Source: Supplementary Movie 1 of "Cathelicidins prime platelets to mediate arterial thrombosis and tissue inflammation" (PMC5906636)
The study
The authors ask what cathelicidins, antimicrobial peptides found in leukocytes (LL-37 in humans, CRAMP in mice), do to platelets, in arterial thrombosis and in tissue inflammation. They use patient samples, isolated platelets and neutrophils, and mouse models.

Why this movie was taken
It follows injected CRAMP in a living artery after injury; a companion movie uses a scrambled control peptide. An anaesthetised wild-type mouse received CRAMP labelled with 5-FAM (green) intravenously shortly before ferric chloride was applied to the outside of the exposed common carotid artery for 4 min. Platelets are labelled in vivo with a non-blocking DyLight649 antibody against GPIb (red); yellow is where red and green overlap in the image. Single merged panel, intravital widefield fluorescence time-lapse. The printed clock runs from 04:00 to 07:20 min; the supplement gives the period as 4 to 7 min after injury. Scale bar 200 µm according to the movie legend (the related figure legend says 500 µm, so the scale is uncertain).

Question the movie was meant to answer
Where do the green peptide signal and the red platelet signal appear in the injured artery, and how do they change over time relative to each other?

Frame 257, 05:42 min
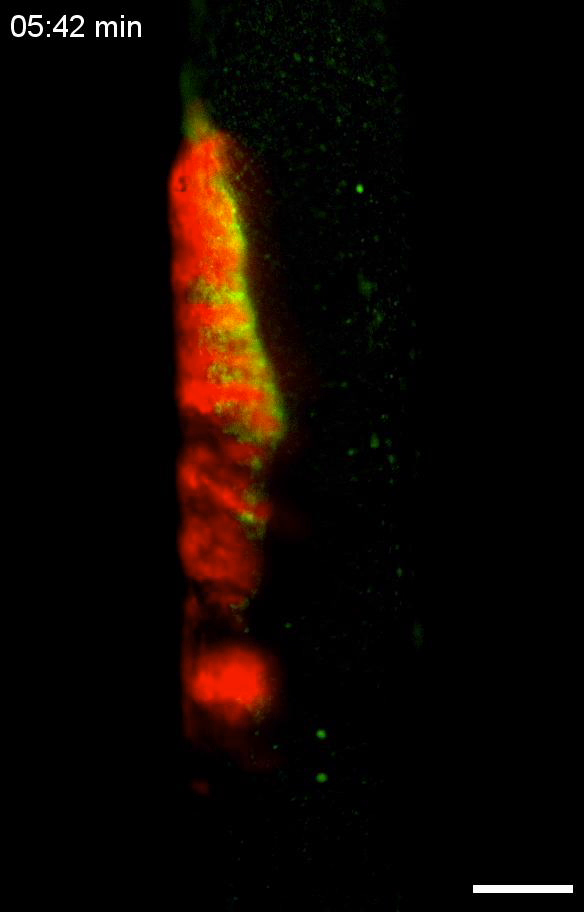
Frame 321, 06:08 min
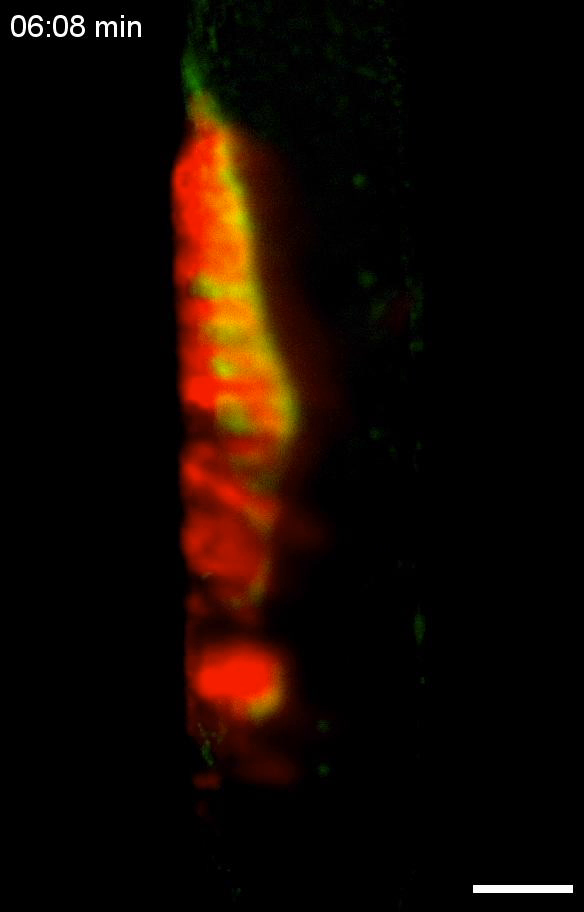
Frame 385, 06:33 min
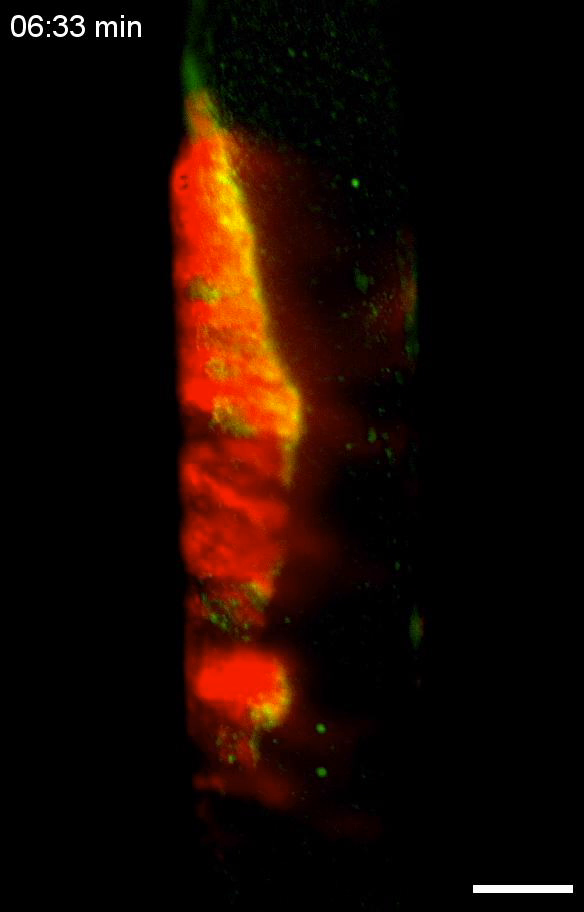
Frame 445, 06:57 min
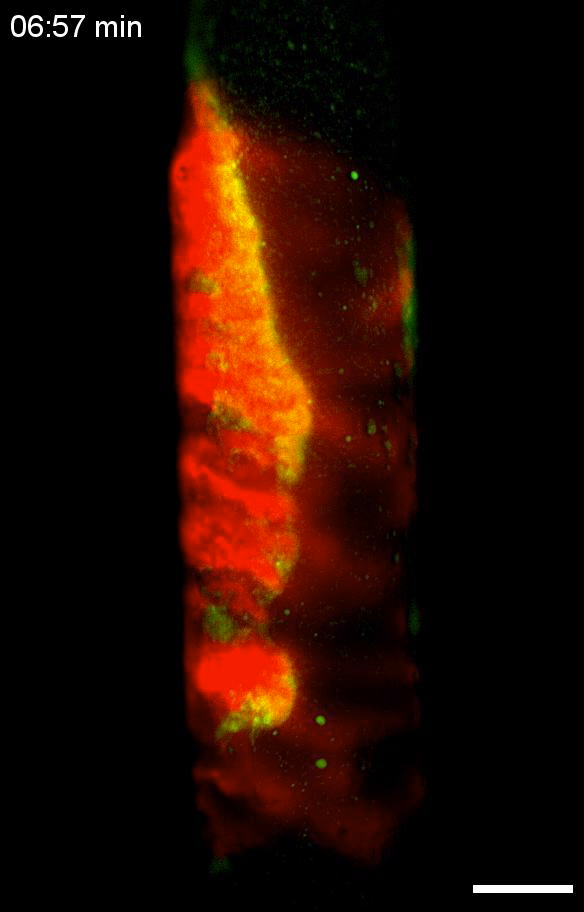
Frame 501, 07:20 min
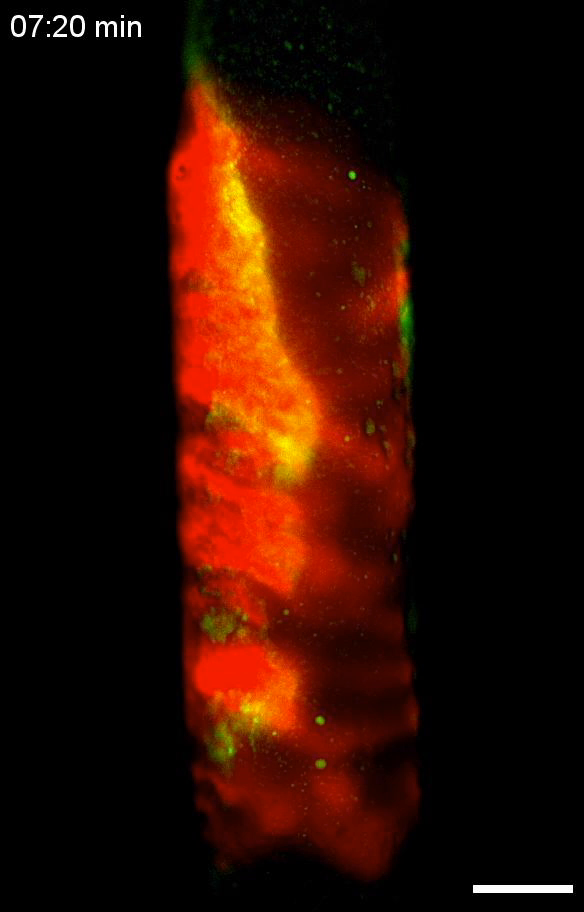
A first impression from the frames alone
Layer order looks reversed on the opposite wall: CRAMP outside, platelets toward the lumen. Seen: on the main deposit CRAMP forms the blood-facing side and platelets the wall-side bulk. On the opposite wall, from about 06:16, the CRAMP streak runs along the outermost vessel edge while much of the GPIb signal lies on its lumenal side or just along from it. Inference: here CRAMP may be held first by damaged wall or matrix with platelets added over it, a different capture mode from the main thrombus. Important caution: in both deposits CRAMP is displaced in the same image direction relative to platelets, so a lateral channel offset could contribute to both layer orders.

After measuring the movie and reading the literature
Peptide patch at far wall, not reversed layers
In one artery, a short patch of green peptide signal lies beyond the platelet signal at the far wall edge, but nearby the order fades or reverses, platelets mostly brighten first, and the control-peptide movie also shows green wall edges, so a reversed layering or a separate way of catching the peptide is not shown.

What is missing comes first: the channels cannot be registered absolutely, the image is a single widefield projection, and the scrambled-peptide movie has no far-wall platelets. All findings concern one deposit in one animal.

Platelets form the main thrombus on the left wall, and late in the movie platelet fluorescence also reaches the opposite wall. A green streak is present there and grows from about frame 326-343. With red crosstalk removed, green's outer edge lies beyond red's in 159/159 frames for rows 300-325 and 141/141 for rows 325-340, by about 6-14 pixels, and a fixed threshold agrees in 157/159 and 141/141. About half of the green overlaps red.

The order does not hold along the wall. At the bright platelet plaque just beside it green was outside in 82/86 frames before frame 460, but in only 15/42 after. Further up, the small outward gap depends on the threshold. The green and red peaks sit 26-33 pixels apart along the wall. So late on the picture is best described as neighbouring patches, one green-rich and one platelet-rich, with a local outward step at the green one. The earlier, wider green-outside line speaks against a purely patchy reading.

The channel-offset caution was fair: green is also to the right of red at most rows of the early main thrombus. One constant shift cannot give both about -2 and +8 pixels on the same wall late on, but it may contribute, especially before frame 460. Pulsation adds jitter, without an odd/even effect.

'Peptide held first, platelets added' is not supported. At a quarter of the rise red leads in two of three bands by 26-36 frames and ties in the third; at a tenth, green leads in that third band. Faint green puncta were near the edge from the start, so sparse early wall label remains possible. A refocus at frames 300-325 weakens any claim about order. In Movie 2 green also appears along both vessel edges from about frame 310; peptide or autofluorescence is unknown, but wall-edge green is not shown to be CRAMP-specific.

Out-of-focus platelets from the curved vessel would put red on the lumen side of any rim signal. That is inference, fitting the diffuse red.

The paper reports only platelet association; Fig. 1e seems to precede this deposit, and Supplementary Figs 2 and 3 show no injected peptide. A limited search found no match. The local green-outside patch is seen; reversed layers and a distinct capture mode are unproven.

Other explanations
Percentages are separate and overlap.
1) Constant lateral channel shift as sole cause, about 12%. For: early main-thrombus green edges are also to the right of red by about +1 to +9 px at most rows, and before frame 460 the far-wall shift is positive in nearly all rows. Against: late, the same wall goes from about -2 to +8 px within 60 rows; on a lower far-wall spot (frames 365-410) faint red peaks about 3-4 px right of green (weak, codec bleed possible; in later frames red lies to the left of that spot). A part contribution of 1-2 px or more early is not excluded.
2) Sequential exposure plus pulsation, about 5% as main cause: jitter exists, but odd and even frames give the same hot-spot gap (5.8 and 5.9 px).
3) Damaged wall holds peptide first, platelets added inside, about 12%. For: the persistent outward gap; faint green puncta at the edge beforehand; green first at the 10% level in one of three bands. Against: red first in two of three bands; green edges also with scrambled peptide, so not shown to be CRAMP-specific.
4) Refocus or display change revealing existing wall signal: about 25% as contributor to onset, not to later growth.
5) Platelets with lost or hidden GPIb in the green patch: about 8%, untested.

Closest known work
Nearest opened: PMC5906636 (source): same movie, platelet association on the thrombus; it does not describe the far wall. What is left as new is only a local green-outside patch in its movie. PMC10114025 (opened in part, review by overlapping authors): cathelicidin effects on platelets, endothelium and coagulation; no spatial order in the passages read. PMC11334414 (opened in part): LL-37 immune complexes activate platelets; no in vivo layers in the passages read. PMC5900850 (opened, stub only): title links cathelicidins and heparan sulfate proteoglycans. PMC6769752 (abstract only): sulfated glycosaminoglycans in LL-37 membrane fixation, tumour cells. PMC7565973 (abstract only): CRAMP augments mouse platelet activation. Seven searches found no report of cathelicidin outside platelets on an injured artery wall; a limited search.

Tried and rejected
Whole-field phase correlation for a differential channel shift: did not track the far-wall gap (correlation -0.1 and 0.05). Static green spots as registration marks: the red rings there look like codec ringing. Late main-thrombus edges: red is clipped near 248 and haloed, so red runs outside green by up to 21 px; not evidence on layers. Odd/even frames: no effect. Fixed threshold in place of half-maximum: hot spot unchanged, upper rows lose their outward order. Movie 2 as a layer control: no far-wall platelets.

